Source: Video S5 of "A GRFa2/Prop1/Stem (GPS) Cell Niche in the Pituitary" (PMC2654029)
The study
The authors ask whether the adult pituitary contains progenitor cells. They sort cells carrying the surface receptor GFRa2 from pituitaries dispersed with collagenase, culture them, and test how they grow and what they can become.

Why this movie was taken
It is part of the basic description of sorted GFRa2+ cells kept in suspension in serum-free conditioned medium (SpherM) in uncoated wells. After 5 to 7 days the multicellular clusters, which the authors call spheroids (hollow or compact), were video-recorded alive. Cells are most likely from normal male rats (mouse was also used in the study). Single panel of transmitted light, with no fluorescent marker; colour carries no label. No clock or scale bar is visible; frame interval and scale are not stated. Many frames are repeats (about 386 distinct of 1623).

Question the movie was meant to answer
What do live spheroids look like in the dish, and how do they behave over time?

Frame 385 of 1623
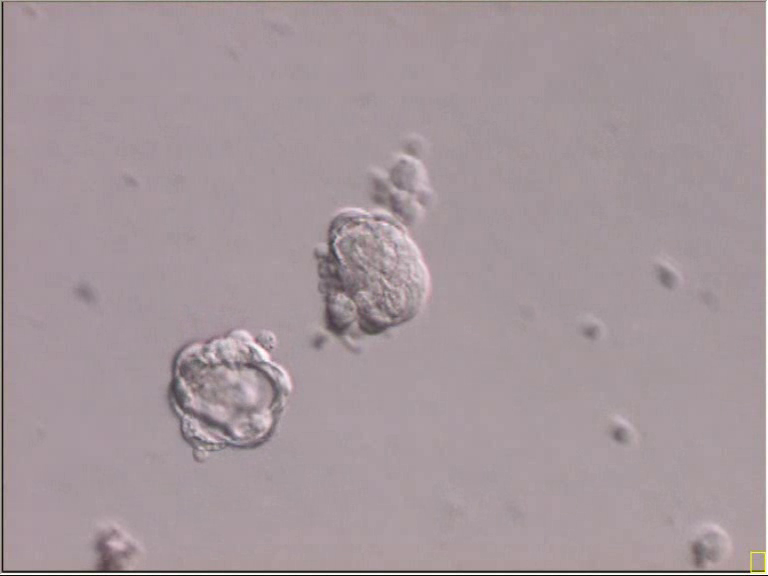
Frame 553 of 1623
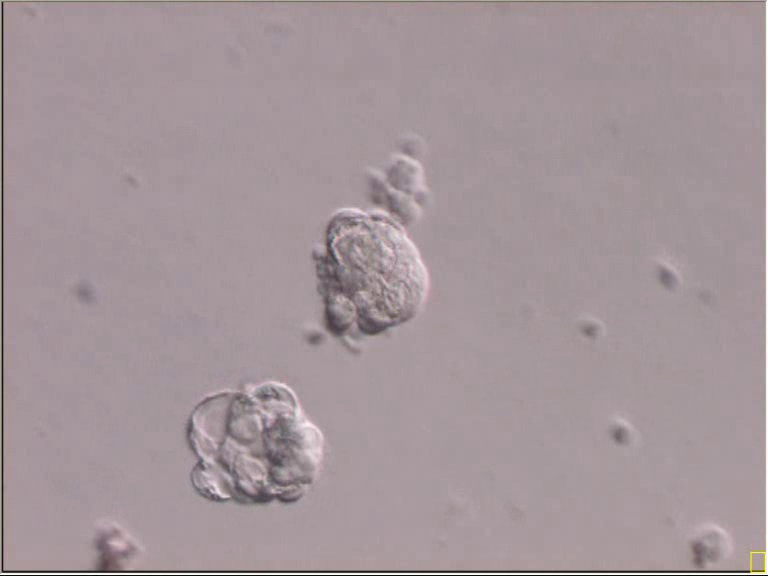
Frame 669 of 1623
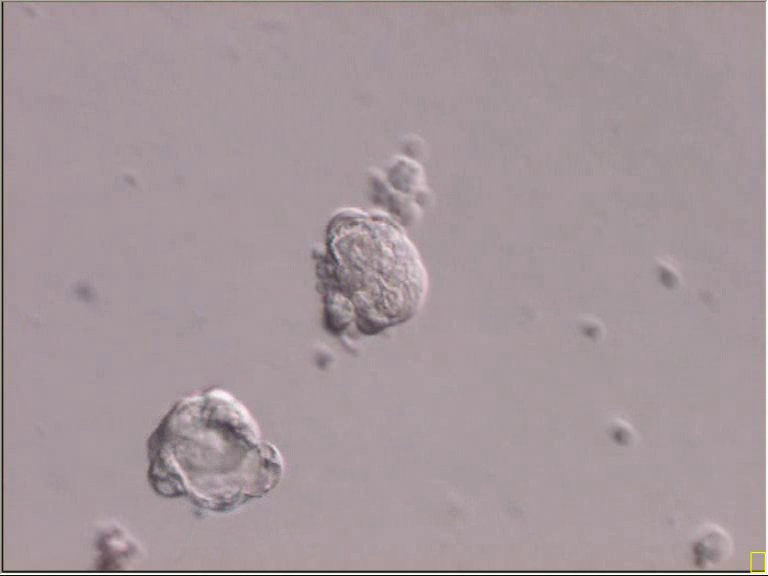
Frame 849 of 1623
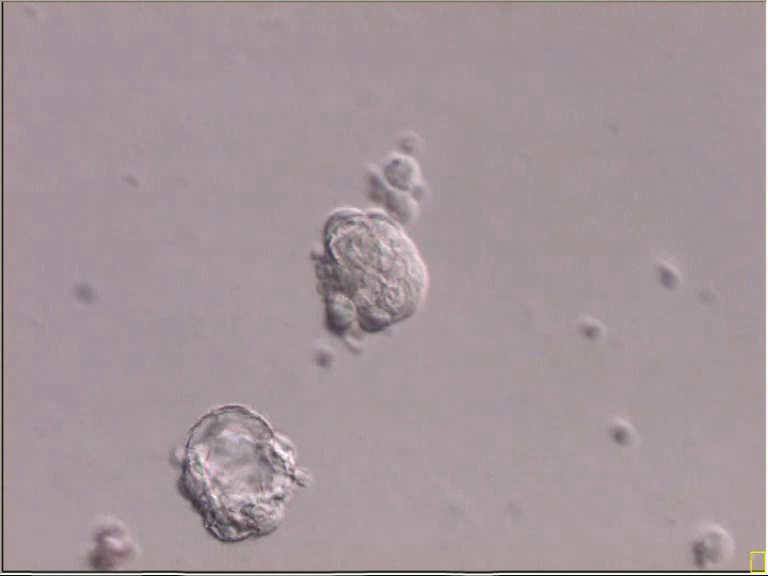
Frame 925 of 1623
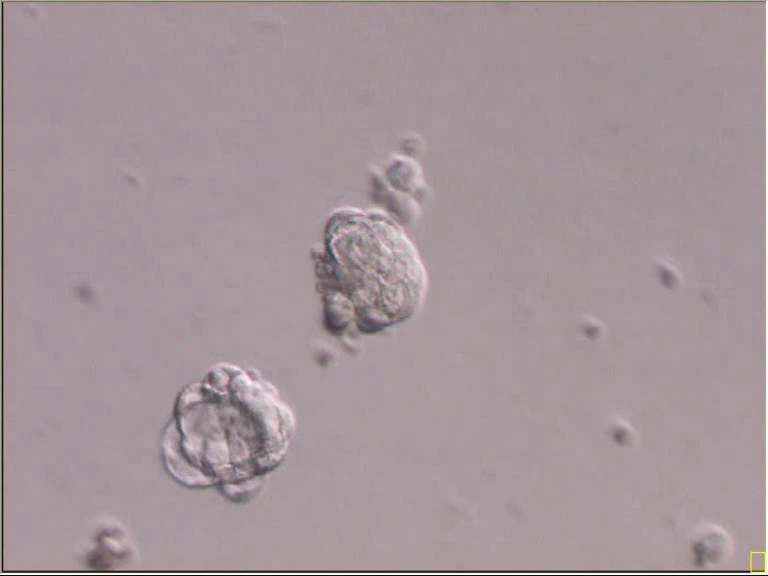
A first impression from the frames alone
The path curls in the same sense as the spin, and the curl reverses when the spin reverses. Seen in the frames: while the spheroid spins anticlockwise, its heading also turns anticlockwise in repeated open loops. It moves left, down, then right from about 278 to 602. It moves left, down, right, up and left again from about 649 to 1101, in a loop roughly one diameter across. After the spin reverses, the heading turns clockwise (right, down, left, up-left, about 1343 to 1621) in a much tighter loop, roughly a quarter of a diameter across. In two stretches (about 695 to 880 and 1435 to 1621) the heading follows the dome at a roughly steady offset. The offset differs between the two, and the link is lost around 925 to 1065 and is unclear around 1149 to 1343. Inference: a uniform drift would not bend the path with the body. A body carrying a fixed off-axis thrust would circle in its spin sense and change handedness when it tips over. My notes saw one curve, then judged the fixed-thrust idea weakened; the whole track partly restores it. Spin next to the well floor could also steer the body sideways.

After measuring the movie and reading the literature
Spinning cell ball's path curls with its spin
In one film of one freely moving hollow ball of pituitary cells, the path bends the same way as the ball spins and bends the other way after its one large spin reversal; why it does so was not tested.

Limits first. This is one spheroid in one movie with one large spin reversal. Cilia could not be blocked, frame times are unknown, and no other movie shows a free spheroid that could serve as a repeat. One test also went against the strict version: inside the anticlockwise phase alone, the amount of turning does not follow the amount of spin (r 0.11-0.50).

What is seen: the hollow pituitary spheroid spins, tumbles and travels, and its path curls in the sense of its spin. Spin is near zero at frames 370-430, anticlockwise to about 1205, then clockwise. Repeated, smeared and skipped frames make frame count a poor clock, so I compared turning and spin per unit of path. Signs agree in 26 of 28 bins, or 28 of 31 with ambiguous sharp turns included: 17 of 19 anticlockwise, 10 of 10 clockwise, 1 of 2 early. At other bin widths agreement ranges from 12 of 15 to 48 of 52, and the shift test for signs is not always significant. A track from internal features agrees, and spinning the outline in place moves its centre by only about 1 px, so shape does not fake the curl.

The best stretch is 768-947, heading +115 and spin +120 deg, slope 1.00. Six of 12 chosen stretches have a slope near one; two have the wrong sign; and at 285-440 the heading turned 52 deg without spin. The large loop is about half a body diameter wide, smaller than first noted.

My reading is a thrust fixed in the body and re-aimed by tumbling, at about 55%. The changing offset between heading and body has to be put down to tumbling, which is visible but was not linked by measurement. Turning on an off-centre floor contact is a serious rival, because the turning centre often lies inside the outline. Floor traction while tumbling and chance also remain. Cilia as the motor are an inference from the paper's statement about such spheroids.

The paper reports only 'active movements' and 'moving fast'; Figures 4 and S3 show no motion data. Looping ciliated airway spheroids, with curvature taken as rotation over speed, are known, and nasal spheroids spin by cilia. What remains new is one pituitary example whose curl reverses with its spin: real, modest and largely expected.

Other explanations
1. Turning about an off-centre floor contact or brief tether, about 17%, more for the tight loop. FOR: speed over spin rate puts the turning centre 12-43 px from the centroid in 6 of 14 stretches (1311-1540 and 768-947, also 440-600), inside the outline; 51-53 px in two more, near the edge. Kinematics cannot separate this from thrust plus spin. AGAINST: long near-straight runs and ratios of 69 px or more in 6 of 14 exclude a lasting tether.

2. Rolling or floor traction during tumbling, about 14%. FOR: large jumps come with tumbling, and the weak match in the anticlockwise phase leaves room for another steering term. AGAINST: clean in-plane lock at 768-947. Out-of-plane rolling was not measured.

3. Two slow trends that match by chance, about 8%. FOR: one large reversal; correlation mostly from the phase change; shift p limited by few shifts. AGAINST: clockwise phase r 0.86-0.92, slope one at 768-947.

4. Flow or eddies, about 4%. Red debris drifts left (x 118 to 60) without loops, right debris is still; both may rest on the floor.

5. Silhouette artefact, about 2%. Spun in place, two real frames give 0.5-1.0 px wobble, and the internal-feature track agrees.

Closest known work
Nearest, opened at passages: PMC12467051 (AggreBots). Human airway ciliated spheroids on a flat well floor mostly move in a 'progressing spiral motion akin to a loop-de-loop'; path curvature is computed as body rotation over speed; a chiral assembly favours loops. Same: looping of a self-propelled ciliated spheroid with spin tied to curvature. Different: airway, engineered; curvature is derived from spin rather than compared with it, in the passages read.

PMC10811512 (Anthrobots, opened at passages): circular and linear paths linked to cilia symmetry; no spin-versus-curl test in those passages.

PMC5364668 (nasal spheroids, opened at passages): cilia spin healthy spheroids around their own axis; no paths.

PMC8187229 (abstract only): simulated multi-ciliated swimmers, spin and helical paths.

Left as new: pituitary origin, and one within-object reversal of curl with spin. Pituitary searches found no motility paper.

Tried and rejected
First segmentation lost the dome. Automatic dome axis jumped by 100 deg or more between bins, so 'heading follows the dome at a steady offset' was not tested directly; cumulative spin was used instead. Longer-lag spin fails after about 1560. S4 tracking was redone and is still poor late. Small-spot template tracking lost lock and was not used. A strict turn-by-turn lock through the whole movie is rejected: the anticlockwise phase shows only weak correlation.

